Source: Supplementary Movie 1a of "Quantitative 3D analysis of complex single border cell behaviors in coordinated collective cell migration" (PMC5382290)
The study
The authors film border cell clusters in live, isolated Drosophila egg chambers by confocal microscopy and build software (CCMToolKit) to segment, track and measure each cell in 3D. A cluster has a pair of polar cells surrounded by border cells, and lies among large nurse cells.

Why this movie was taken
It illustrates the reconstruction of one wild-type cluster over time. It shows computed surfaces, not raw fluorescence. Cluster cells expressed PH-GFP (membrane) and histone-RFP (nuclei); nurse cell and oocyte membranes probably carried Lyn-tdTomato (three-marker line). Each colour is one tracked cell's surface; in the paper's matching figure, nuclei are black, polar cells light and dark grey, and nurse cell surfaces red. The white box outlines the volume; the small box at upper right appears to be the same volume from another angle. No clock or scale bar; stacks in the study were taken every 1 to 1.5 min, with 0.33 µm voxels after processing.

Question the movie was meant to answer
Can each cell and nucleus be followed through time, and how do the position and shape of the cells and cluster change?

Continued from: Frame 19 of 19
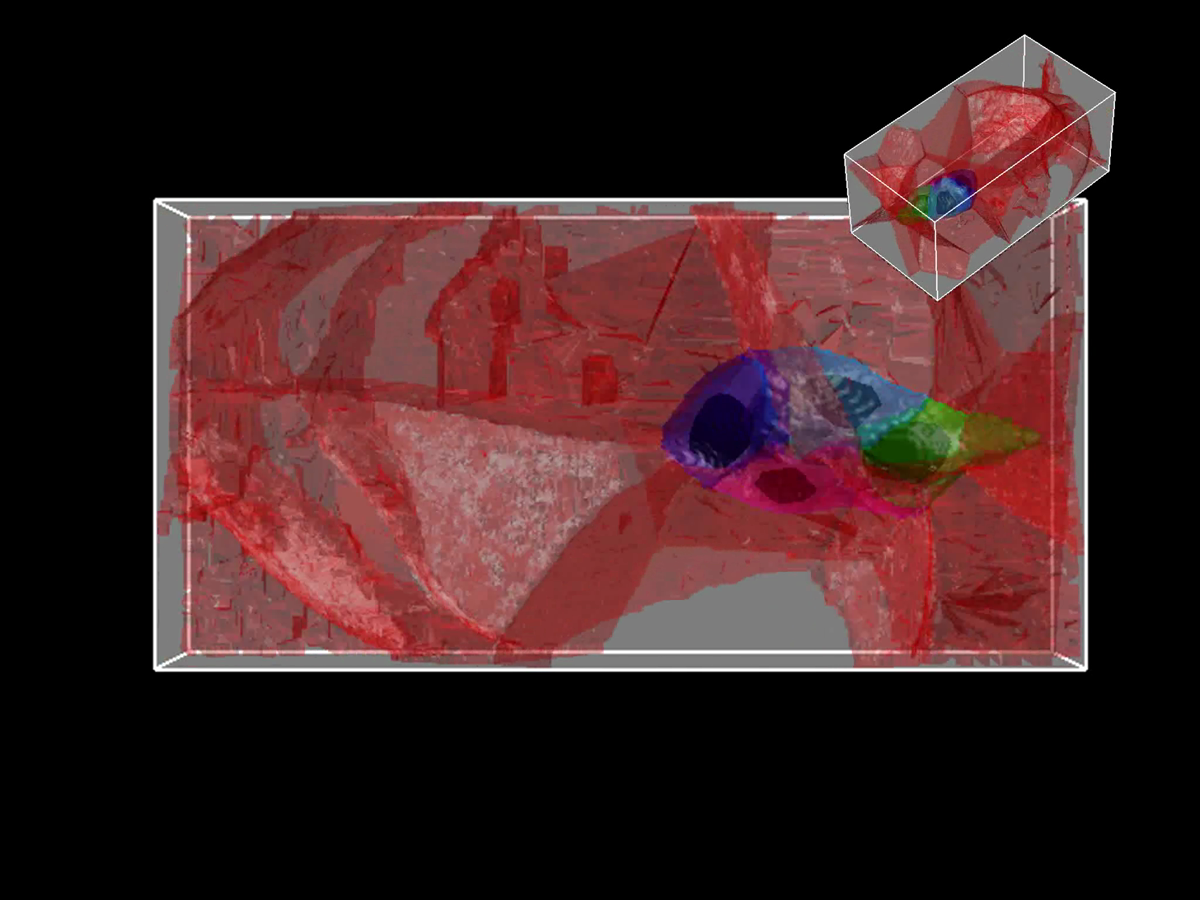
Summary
Border cells migrate as an adherent group between nurse cells. In other work, polar cell Unpaired makes them motile, PVR and EGFR guide Rac to the front, and E-cadherin provides traction and holds the group together. None of these was labelled here.

If each frame is one stack, the movie spans about 18 to 27 minutes, in which the cluster advances roughly its own length. The leader first extends a slender process, then moves its nucleus into the widened base by frame 7 (6 to 9 minutes), while the upper follower shows a rearward extension that soon vanishes. Reach, pause and pull follow, with the leader's tip pausing near a nurse cell junction at frame 12 (11 to 16.5 minutes). By frame 15 (14 to 21 minutes) the leader has pushed through, stretching the cluster. The upper follower then closes on the leader, the rear and lower cells follow without closing the gap, and the leader sends a pointed process into the next junction. Followers shift contacts throughout, but the leader keeps its place.

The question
The movie largely answers yes. Four border cells and their nuclei keep consistent identities across all frames, although neighbours or nurse cell membranes partly cover some. The two polar cells are hidden in this view, but the study's nuclei-only reconstruction of the same cluster shows both in the core throughout and no further border cells.

All four nuclei advance by broadly similar distances, the upper cell's most and the lower cell's about a fifth less than that, but in uneven steps. The leader stays tapered while its process narrows, thickens and re-forms. The span from leader to rear nucleus shrinks by about a third by frame 9, is restored by 15, and at 19 is about a tenth above its starting value, as the cluster narrows. Perspective and the lack of a scale bar prevent measured speeds or volumes, and tracking accuracy needs the raw fluorescence.

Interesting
First, the upper follower's nucleus starts behind the lower cell's (frame 1), draws level near frame 13 and ends ahead of it (frame 19). Leader and rear cell keep the two ends and the polar nuclei keep their order, so tumbling of the whole cluster is unlikely; one flank seems to slide past the other. Measuring 3D contacts between cells would show whether neighbours really exchange.

Second, the upper follower extends processes along other nurse cell junctions, rearward in frames 6 to 7 and 10 to 11 and sideways in 14 to 15, and each disappears, yet its nucleus travels furthest. It may sample paths before losing to the leader. In other work, Misshapen restricts protrusions to the leader and supports contraction at the rear and at protrusion bases [PMC6718686]. Raw membrane images would test segmentation, and photoactivating or inhibiting Rac in this one cell would test competition.

Third, the leader pauses near a junction for one step at frame 12, then passes through by frame 15. Junctions may act as gates, where resistance, available space or a shallower attractant gradient sets the pace. This is one tentative example, and the tip also slows at other times. Many clusters could be aligned to junction position, and nurse cell tension altered by laser cuts or myosin knockdown.

